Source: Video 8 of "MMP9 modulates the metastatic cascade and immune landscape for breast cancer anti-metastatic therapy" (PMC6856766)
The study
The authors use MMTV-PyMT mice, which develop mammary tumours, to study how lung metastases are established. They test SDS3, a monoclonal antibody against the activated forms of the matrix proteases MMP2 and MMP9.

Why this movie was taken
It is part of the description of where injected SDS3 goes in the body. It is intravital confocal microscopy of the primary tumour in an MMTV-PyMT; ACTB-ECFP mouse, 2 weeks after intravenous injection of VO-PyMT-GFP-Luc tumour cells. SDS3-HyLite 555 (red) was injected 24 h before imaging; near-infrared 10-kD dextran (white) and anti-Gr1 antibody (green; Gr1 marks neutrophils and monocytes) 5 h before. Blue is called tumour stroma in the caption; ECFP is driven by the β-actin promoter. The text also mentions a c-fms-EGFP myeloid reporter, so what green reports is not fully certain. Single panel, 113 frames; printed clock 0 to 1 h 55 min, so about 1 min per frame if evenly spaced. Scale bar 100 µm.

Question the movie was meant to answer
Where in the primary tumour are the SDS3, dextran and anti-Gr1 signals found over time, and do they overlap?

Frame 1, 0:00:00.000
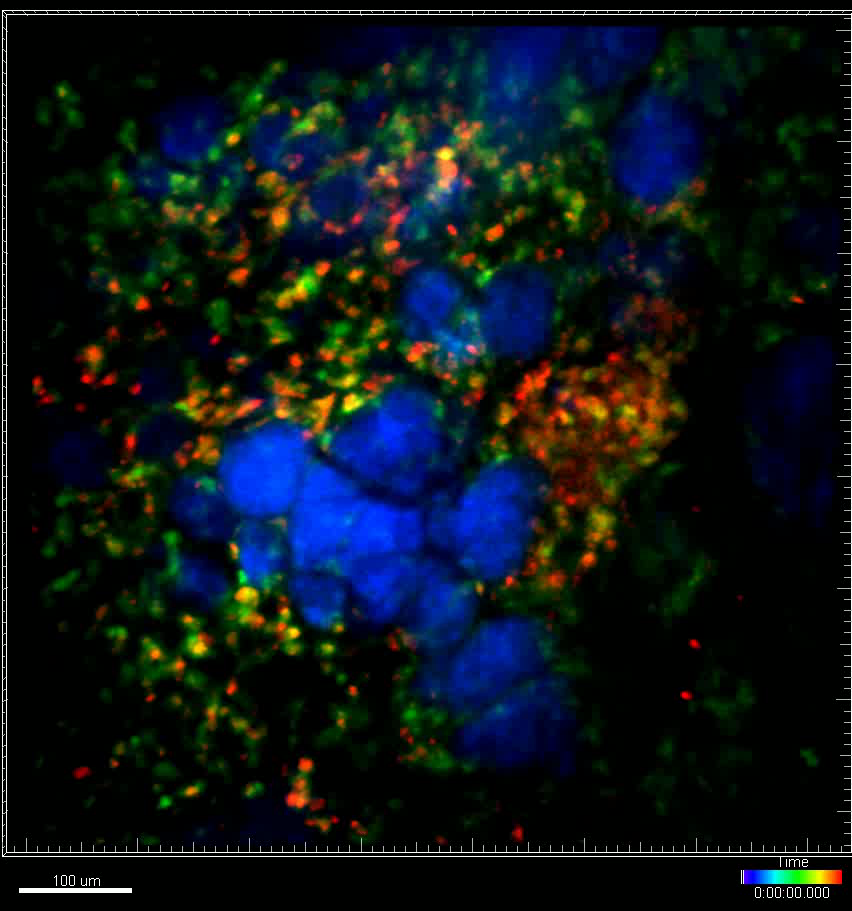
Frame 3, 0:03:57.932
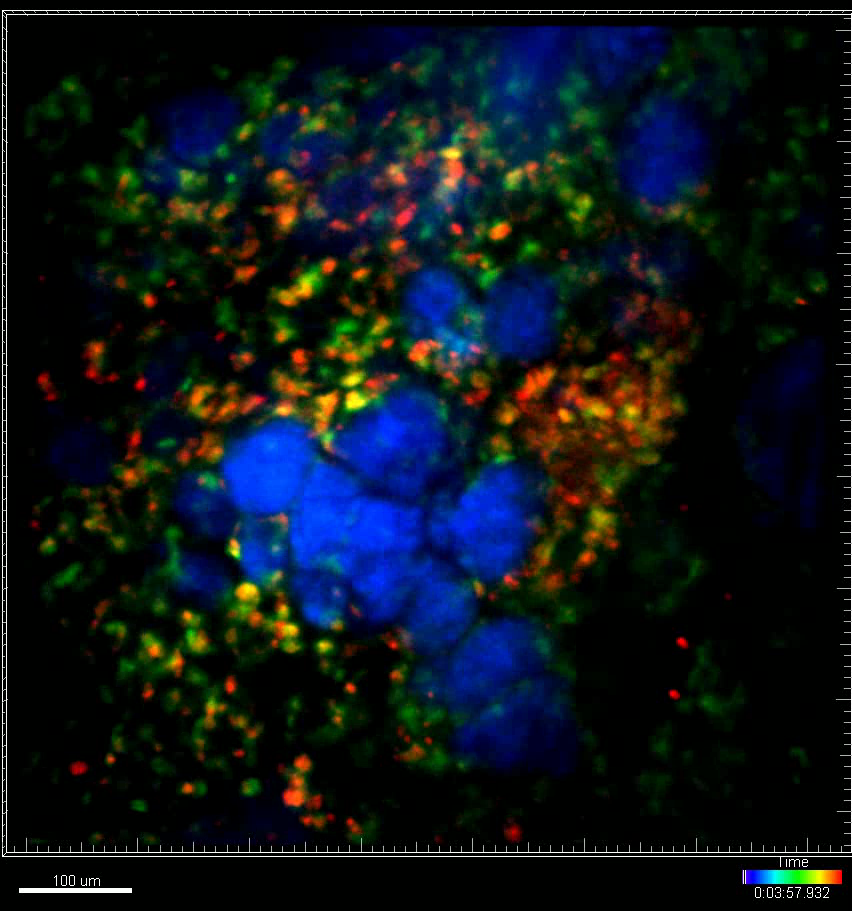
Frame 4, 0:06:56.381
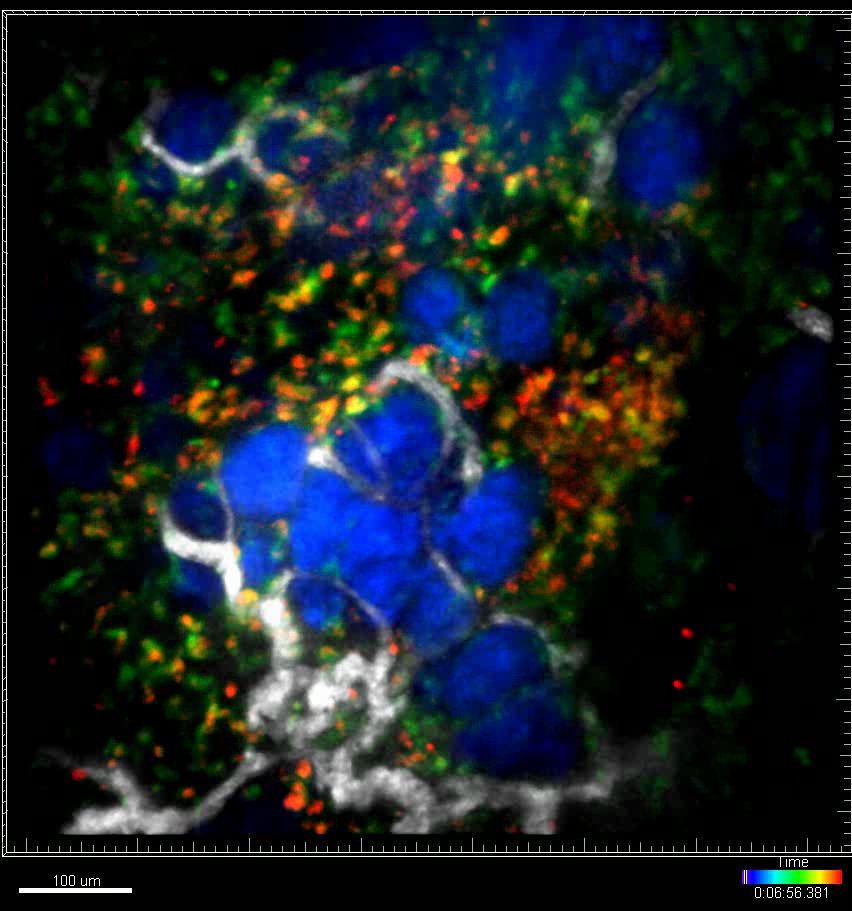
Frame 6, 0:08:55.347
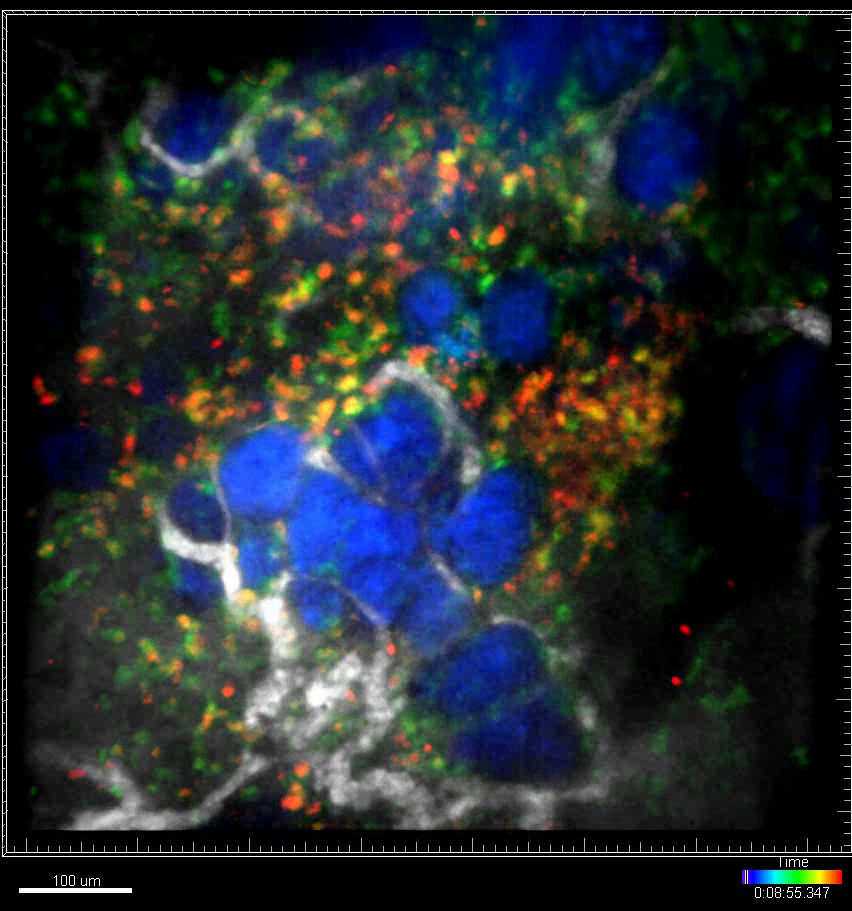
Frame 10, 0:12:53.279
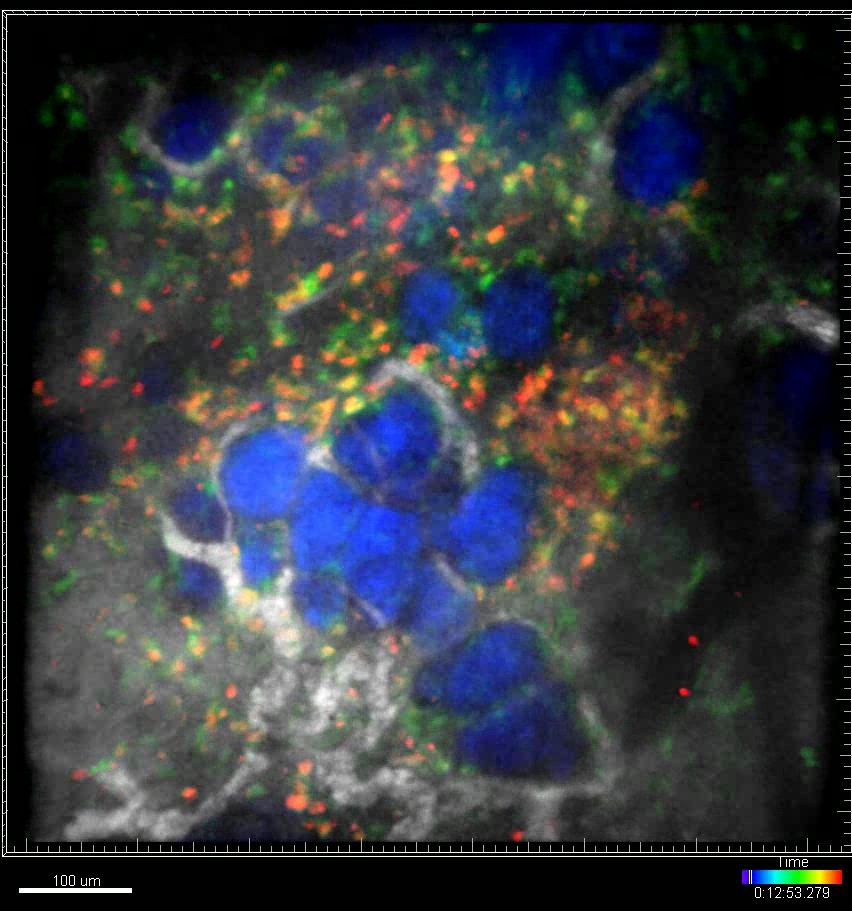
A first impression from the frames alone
The green channel may have two sources: a settled population present before dextran arrives, and crawling cells that become obvious only about an hour after it. Frames 1 to 3 have no dextran haze, yet almost all green-channel cells hold their places over four minutes. Dextran fills vessels only between frames 3 and 4. Green dips, then recovers, and crawling cells with little SDS3 or dextran become obvious from about 1:03. Haze can hide crawlers in mid-movie but not in the first frames. The caption groups dextran and anti-Gr1 at one injection time. If dextran was really given near 0:05, anti-Gr1 may have been too. The early settled signal could then be c-fms-EGFP or an earlier dose, and the crawlers could be newly labelled blood neutrophils or monocytes that later entered the tissue. This would explain the two behaviours, but the injection timing is inferred, and focus or detection changes also affect green.

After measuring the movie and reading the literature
Crawling green cells increase; second label unproven
In one tumour movie the share of green cells that move rises gradually over two hours, but the paper's own figure labels green as a built-in myeloid reporter, so a second, newly injected label is not needed and was not shown.

First, what could not be tested: the mouse's genotype, the injection log, raw single channels and a neutrophil marker. The source of green therefore rests on the paper's labels, not on the pixels.

What is seen. Dextran is absent in frames 1-3 and fills vessels by frame 4. It thus appears to have arrived during imaging, not 5 h earlier as captioned (inferred). Settled green cells are present before it: 4 of 780 spot ends are movers in the single one-minute pair available. Later, small red-poor green cells crawl. Movers rise from 59 of 7210 spot ends (0.8%, frames 14-28) to 201 of 7057 (2.8%, frames 101-112), against 0.8% for red spots in both windows. The rise is gradual; nothing starts at frame 61.

What is not shown. Absence of crawlers before dextran: one pair is too little. Their presence is not proven either: two hand-picked green objects are new in frame 3 with plausible partners 26 µm away in frame 4, but focus or position shifts then and early automatic green rates do not exceed red.

Why might movers increase? Green dips and recovers inside ECFP bodies as well as in cells, so the dip is partly channel-wide, though frame-to-frame agreement is only 0.54. I first took this as the main cause of the late crawlers. A level-matched test goes against that: late pairs treated as equally dim still give 2.6-2.9% movers. In the least hazy pixels the share also rises, 12/1596 to 33/1513, but unevenly. Real recruitment or activation and better detection after haze clearance both remain open.

What is green? Figure S3B shows stills of this movie labelled c-fms-EGFP, against its own caption of anti-Gr1. The opened Figure 3 shows Gr1 in white. PMC5009875 states that MacGreen mouse monocytes and granulocytes are EGFP-positive. One reporter can therefore explain both a settled and a motile group; which cells they are is inferred.

Commitment: one c-fms-EGFP source about 75%, two sources about 12%, all anti-Gr1 about 8%, other 5%. The first reader's two behaviours are partly confirmed; the two-label explanation is not supported. What remains new is a modest late rise in moving green spots in one movie, untested elsewhere and of unknown cause. The practical point is that green here should not be read as anti-Gr1 without the acquisition record.

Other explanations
1. Two sources: c-fms-EGFP plus anti-Gr1 injected with dextran near 0:05: about 12%. For: movers rise after dextran, and dextran enters during imaging. Against: Fig S3B label; Gr1 white elsewhere; gradual rise without onset; no green labelling event separable from the white signal. Two green-only objects in frame 3 are weak evidence against.
2. All green is anti-Gr1 given 5 h before, as captioned: about 8%. For: caption. Against: Fig S3B label; Gr1 white in Fig 3.
3. Something else, such as autofluorescence or bleed-through adding to green: about 5%.
Separate question, cause of the late rise: (a) real influx or increased motility of green cells during imaging, about 45%, supported by matched-level and low-haze tests; (b) better detection as haze clears and focus or depth changes, about 55%, supported by the uneven low-haze result and by green excess inside ECFP bodies changing. Relative thresholding gives a less orderly course (2.2% at 29-44, 1.3% at 64-76, 2.8% at 101-112), which goes against a simple monotonic rise.
Drift alone is unlikely late: red 0.8% against green 2.8%; in frames 1-13 it cannot be excluded.

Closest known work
Nearest opened: PMC5009875 (passages): states that MacGreen (Csf1r-EGFP) mouse monocytes and granulocytes are EGFP+. Same reporter principle, which allows settled and motile green cells from one source; differs in being a sheep reporter paper with no tumour or motility imaging. PMC6856766 (source, opened): same movie, identifies green in Fig S3B, no motility analysis. PMC7717901 (opened, no reporter match). PMC8927419 (not opened; abstract opening only): compares CSF1R and CX3CR1 macrophage reporters. Egeblad 2008 is cited by the source; not opened, a lead only. Left as new: the rise from 0.8% to 2.8% mover ends in this one movie, cause unknown.

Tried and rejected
Pure brightness artefact: weakened by level-matched late pairs. Haze as sole cause: weakened but not excluded by low-haze pixels. Early crawlers by automatic counting: rejected, green rate does not exceed red in frames 4-13 and 3-min early pairs are disturbed; 45 green-only lost/new spots in frames 2-3 against 20 (65-68) and 35 (101-104) mostly cannot be read as motion. Linking the two frame-3 objects: only a nearest-candidate match. First trackers failed (a check no output, a check error). Synthetic recall 0.21-0.38, similar early and late, but the synthetic cells were added after white subtraction and do not test haze masking. Literature searches 22-24, 29-31, 36 did not retrieve the original intravital MMTV-PyMT reporter papers.

